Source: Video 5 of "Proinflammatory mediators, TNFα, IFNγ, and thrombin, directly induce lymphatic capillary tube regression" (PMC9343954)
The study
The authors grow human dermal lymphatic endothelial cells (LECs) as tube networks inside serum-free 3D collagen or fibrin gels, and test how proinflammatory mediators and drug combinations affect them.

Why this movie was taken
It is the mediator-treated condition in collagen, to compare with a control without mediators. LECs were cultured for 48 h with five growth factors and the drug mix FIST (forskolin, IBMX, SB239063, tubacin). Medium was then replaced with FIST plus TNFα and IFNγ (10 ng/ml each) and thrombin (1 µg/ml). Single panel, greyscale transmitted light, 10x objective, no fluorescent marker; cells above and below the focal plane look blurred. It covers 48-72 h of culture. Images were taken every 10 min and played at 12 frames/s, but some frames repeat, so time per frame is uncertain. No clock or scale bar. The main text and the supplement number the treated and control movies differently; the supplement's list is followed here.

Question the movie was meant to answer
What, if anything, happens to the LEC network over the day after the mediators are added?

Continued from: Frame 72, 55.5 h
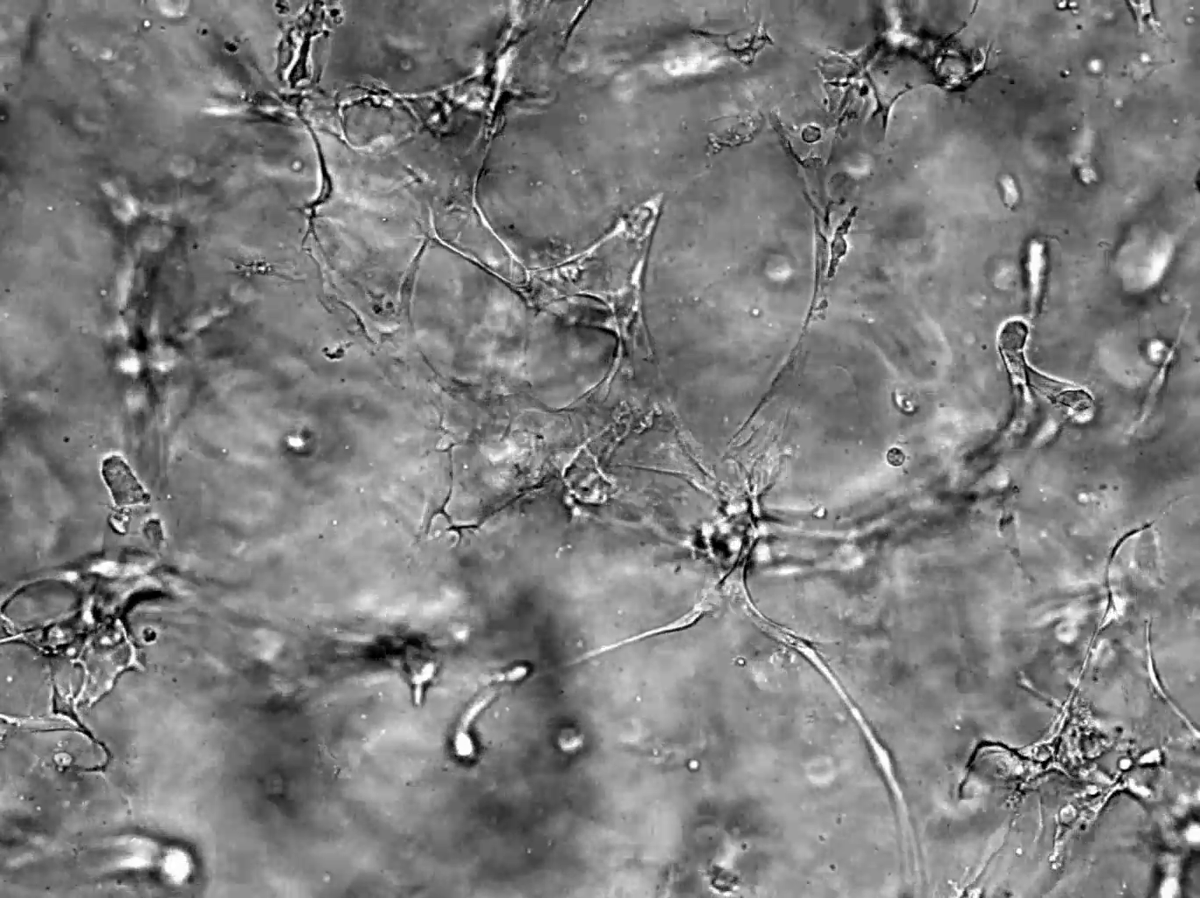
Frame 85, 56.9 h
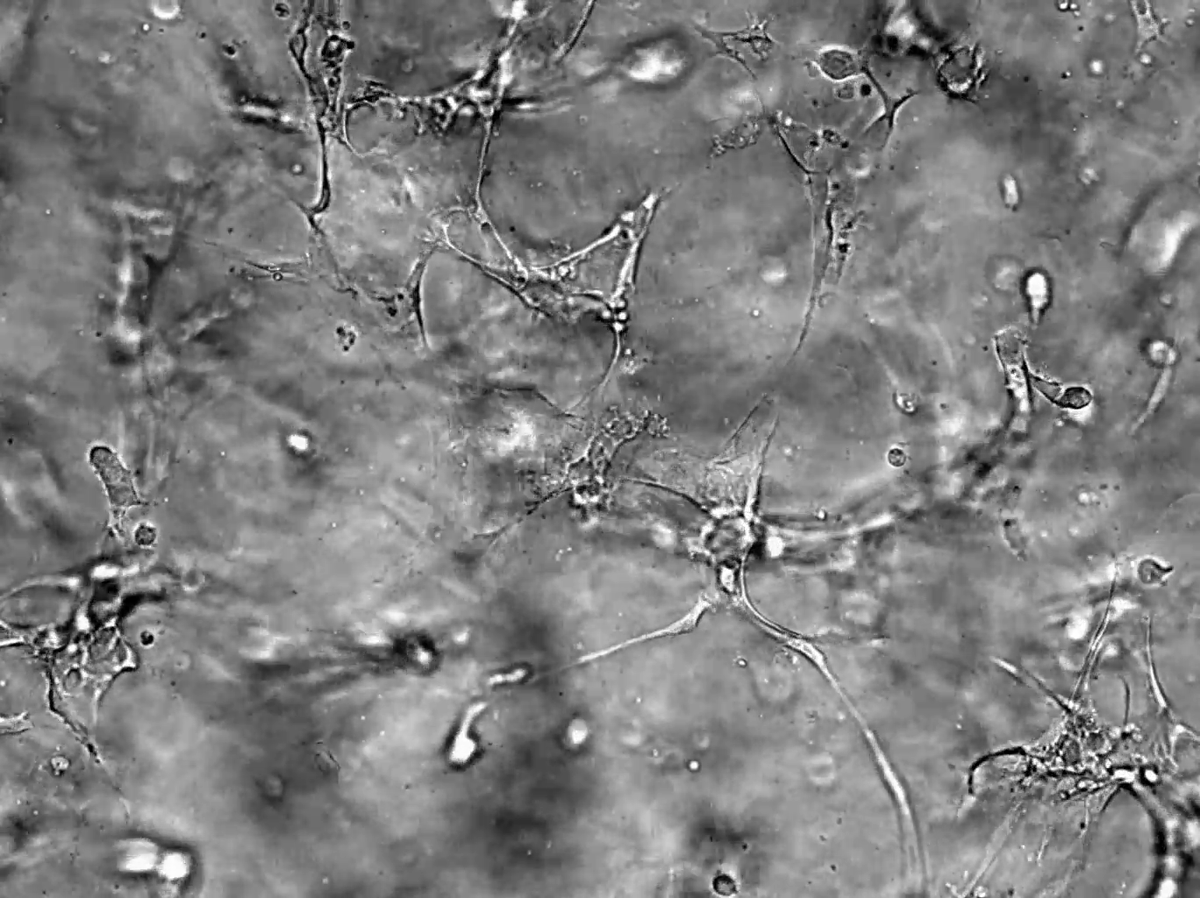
The endothelial sheet is breaking into separate hubs as the thin cells between them fail. The left lobe's lower corner still holds at 55.9 h, breaks into granular pieces by 56.2 h, and its outer strand is gone by 56.9 h, leaving a faint process. The fine strands joining the upper sheet to the main hub also disappear, though a focus shift could hide some residue. Sustained contractility with junction or adhesion loss remains likely, and after about nine hours cytokine-driven programmes probably contribute.

The hub itself stays active: it rounds up yet spreads a thin, grainy fan toward the strap. The strap's taper runs into this fan by about 55.8-56.2 h, so a brief rejoining is likely, but from about 56.5 h the strand fades near its middle and leaves a lower piece on the fan. Failure along the strand, with its foot still attached, suggests that the new adhesion outlasted the stretched process. The process above the sheet keeps its link to the upper cord, supporting true contact. Beneath the sheet, the bright cell's extension narrows to a slender neck by 56.2 h without clearly reaching the spindle cell. At the right edge, a thinly spread cell lying beside an arching process rounds up by 56.2 h, while the process straightens.

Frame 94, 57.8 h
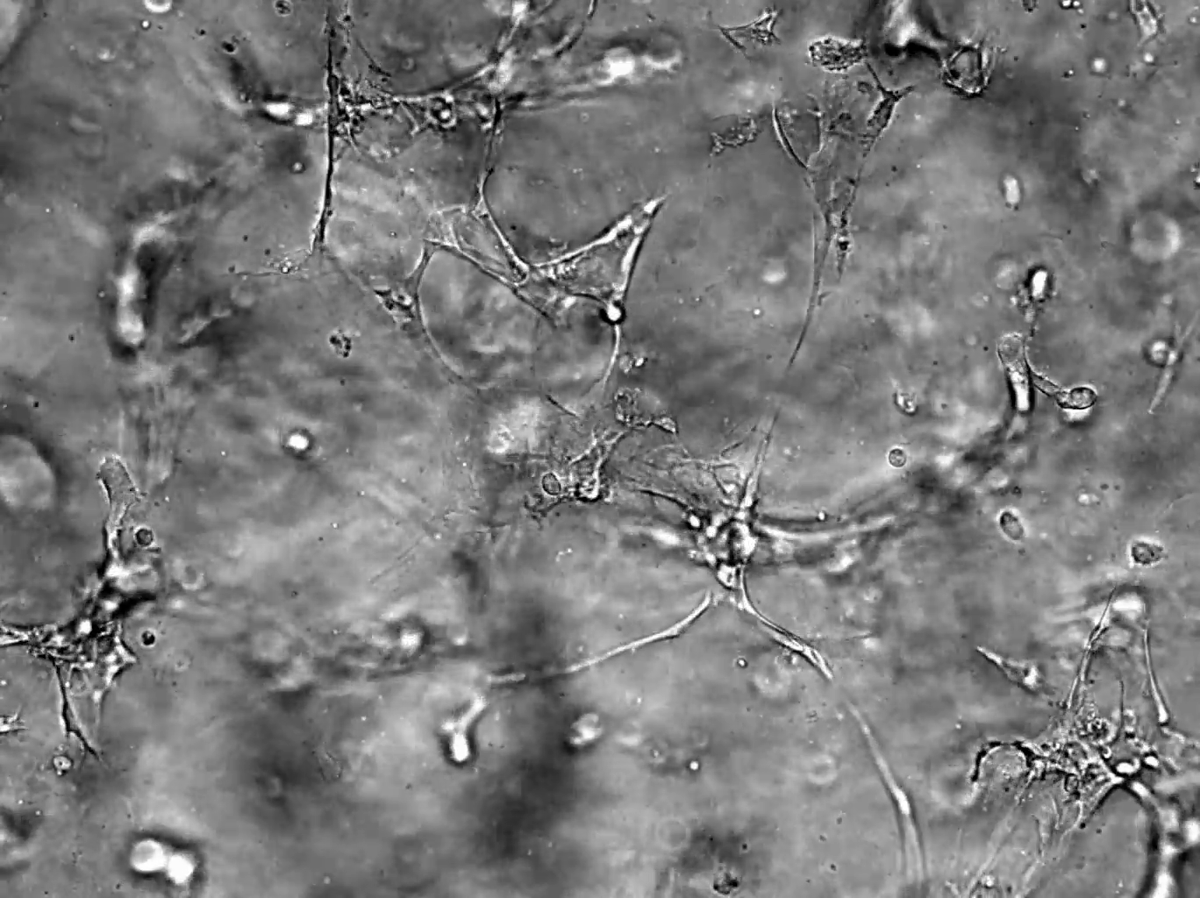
The endothelial network is still pulling into separate hubs while individual cells keep probing for partners. The lobe's remaining process is drawn taut into open gel at 57.1 h, then its outer part is lost by 57.2 h, leaving fine wisps. A rounded compartment appears on the lobe's edge at the same time, perhaps a bleb or vacuole formed as the arm recoiled. Failure of a loaded adhesion fits this speed. The upper-left cord straightens into a taut strand, the hub's fan thins to strands, and at lower right an arm parts from its clump by about 57.3 h and remains as a short spindle.

Against this, the upper sheet steadily lengthens a slender curved process toward the lobe, and by 57.8 h the spindle cell's tail appears continuous with the bright cell's thinned extension, though focus could mimic contact. Microtubule support may permit such thin growth despite contractility. One smooth, oval cell near the upper strap turns granular between 57.5 and 57.7 h, suggesting blebbing or injury; death is unproven.

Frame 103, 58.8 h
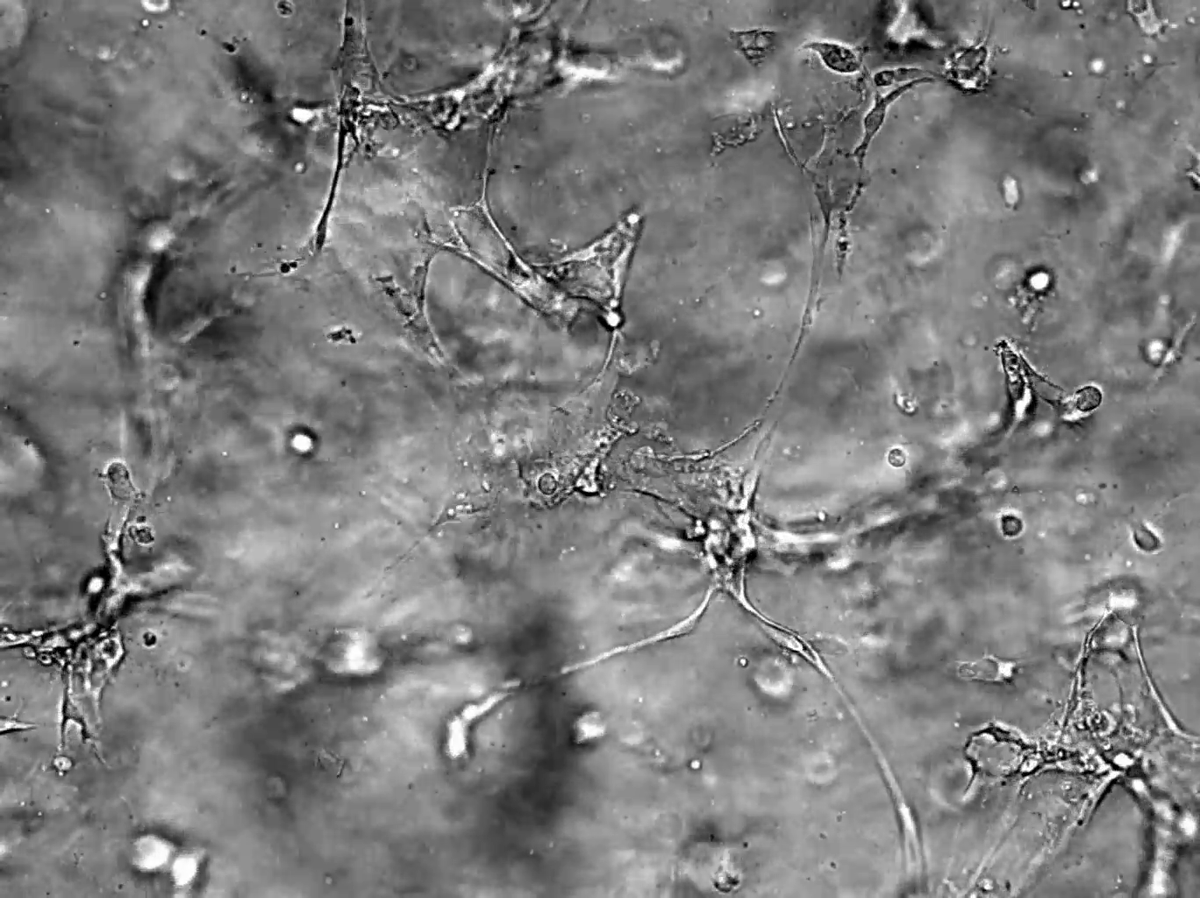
The endothelial cells are now rebuilding some links across gaps that had just opened, so adhesion and protrusion still work about ten hours into treatment. The strap's free taper grows toward the hub and by 58.6 h curves into the fan above it, apparently joining, although overlap in depth could mimic contact. The lobe sends a thin, branching process into open gel along the line of its lost arm, clearest from 58.4 h; retraction fibres or aligned collagen probably guide it. The spindle cell's tail runs more plainly into the bright cell, strengthening the case for contact.

The gains remain single strands. The upper sheet's curved process shortens instead of reaching the lobe, the strap's upper part opens into narrow strands, and the two-armed cell at right becomes more angular and granular. At lower right, a rounded compartment enlarges on the clump, perhaps a vacuole or bleb.

The oval cell that I suggested might be injured regains a smooth outline by about 57.9 h and tapers again by 58.2 h, so its granular phase was more likely reversible blebbing or contraction than death.

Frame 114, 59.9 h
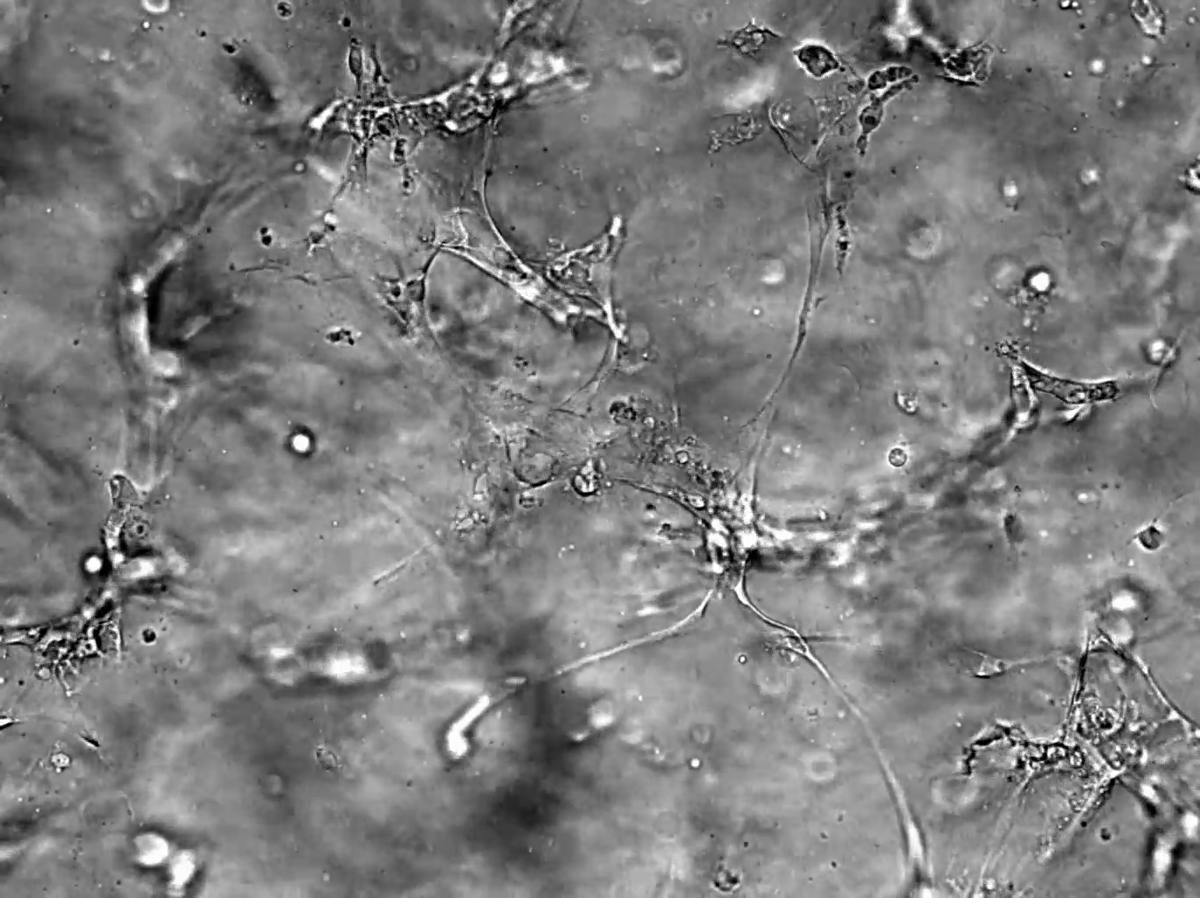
The endothelial network is losing its recent repairs, so the rebuilding I described was mostly short-lived. By about 59.4 h the curved link from the strap into the hub's fan has gone, leaving the strap's straighter taper pointing at the hub. The lobe's regrown process draws back into a bubbly cluster, while a fine, straight thread persists in the gel along its line, probably a retraction fibre or aligned collagen. The upper-left cord's descending arm shortens into stubs and beads from about 59.4 h, and the lower-left clump withdraws its legs.

At lower right, the rounded compartment opens into an arch by 59.4 h, which favours a gel gap over a vacuole or bleb. New junctions and adhesions probably cannot mature under continued contractility and cytokine signalling.

Protrusion survives, however: the two-armed cell spreads its knob into a tapered arm, and a small cell beside the lower-right clump extends a thin process toward it. The hub–spindle–bright-cell link also holds.

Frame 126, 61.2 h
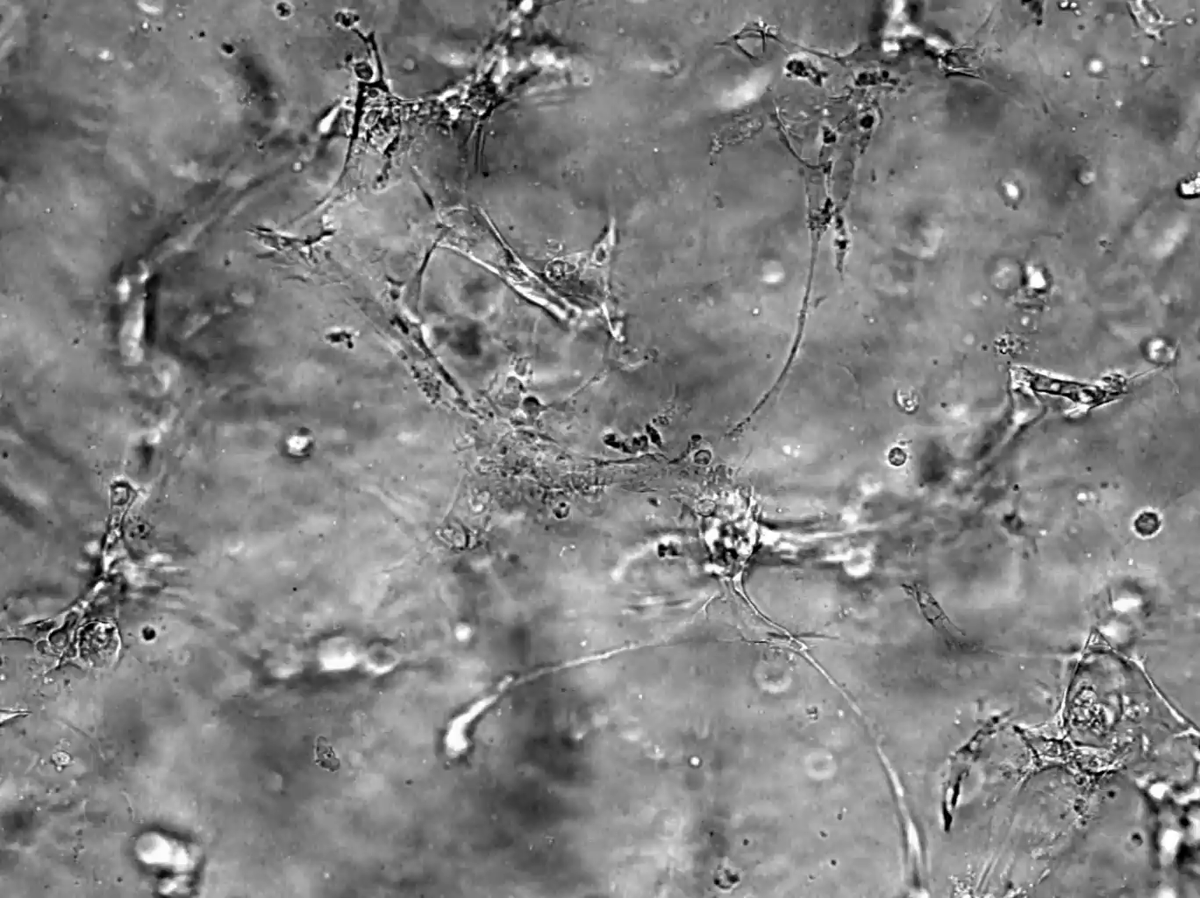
The endothelial cells are still exchanging links: one gap in the central sheet is bridged while connections elsewhere weaken. From about 60.4-60.6 h, the upper sheet's left margin sends a dark, beaded process toward the lobe; by 61.0 h it has straightened into a strand reaching it. Tautness suggests a load-bearing join, so searching protrusions probably still form adhesions. The upper-left cord also regrows its descending arm, which ends in a branched foot.

Losses continue, however. The long process tying the upper sheet to the cord above looks interrupted by 61.2 h, the strap thins to a single strand, and the spindle cell's inner process fades near the hub, though focus could contribute. At lower right, the hook separates from its clump as a curved cell, while the small neighbouring cell withdraws to a spindle trailing a very long thread, as microtubule support could allow.

Dark granular clumps now mark the upper-strap cells, including the oval cell that recovered before, and the lobe's hub side. Renewed blebbing or early cytokine-driven death is possible; neither is proven.

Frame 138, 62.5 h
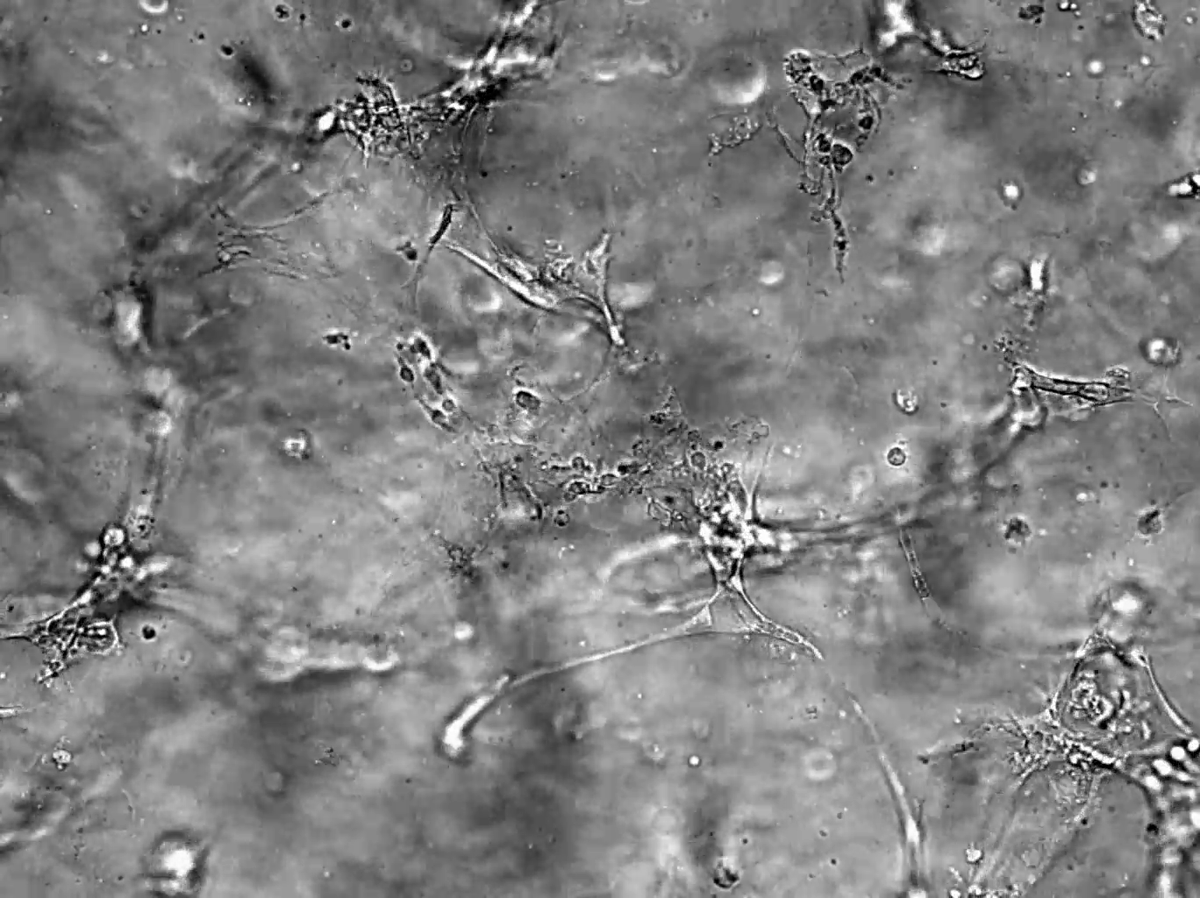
The endothelial network is losing load-bearing links quickly, and more cells now look as if they are fragmenting. The strap parts at its upper end by about 62.2 h, fades while its lower part still reaches the granules beside the hub, and is gone by 62.5 h. The compact cluster of dark, rounded bodies above keeps only the short beaded process that already hung beside the strap. Nearby cells stay in focus, so rupture is more likely than defocus, and it begins where the anchoring cells had become granular. The new strand toward the lobe contracts into an isolated beaded body, the upper-left cord loses its descending arm, and the hub's long lower-right process parts at about 62.3 h.

Rounded granules also multiply between lobe and hub. Cytokine-driven apoptosis is plausible after about 14 hours, but earlier recoveries mean contraction or blebbing cannot be excluded.

Other cells remain active. The hub raises a fine upward fan as the strap fails, the small lower-right cell moves up and appears to touch the hub's right arm, and the two-armed cell sprouts branched processes. The bright cell's link stays continuous with the hub's base, so the fading I noted was probably focus.

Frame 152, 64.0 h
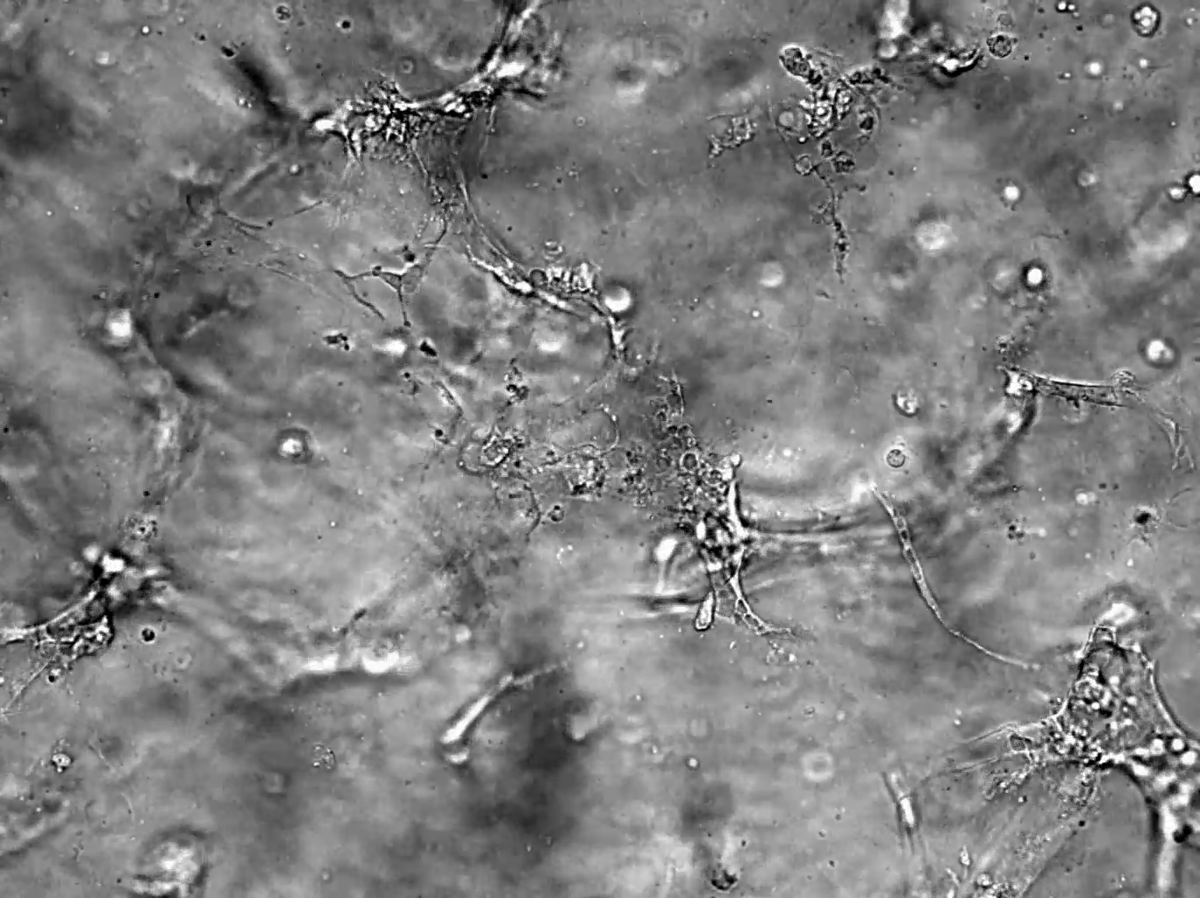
The endothelial network loses its most durable recent repair: the bright cell's link to the hub. By 62.8 h the strand turns thin and beaded while a rounded bulb forms at its foot on the hub, and by 63.0 h it has parted. The bright cell keeps a short tail while the hub's side shortens to the bulb-ended stump. Cytoplasm gathering at one end before both sides shorten fits a tensioned strand thinning to failure.

Death now looks more likely in some cells. The beaded remains of the strand toward the lobe break into scattered, dark pieces from about 63.1 h without re-forming a cell, and the upper-strap cluster separates into rounder granules without re-spreading. Cytokine-driven apoptosis is plausible but has no marker here.

Others remain mobile. The small cell at the hub's right arm extends a long, smooth process toward the lower-right clump from about 63.2 h, without clearly reaching it. A process at the upper sheet's left corner thickens and darkens by 62.7 h, gathers a bubbly foot by about 63.5 h and becomes a branched cell below the upper cord by 64.0 h. Beneath the lobe, a thin branching process appears at about 63.1 h at the outer end of the persistent thread. The upper sheet loses its flared end and contracts into a bubbly strand, favouring slim extensions over spread fronts.

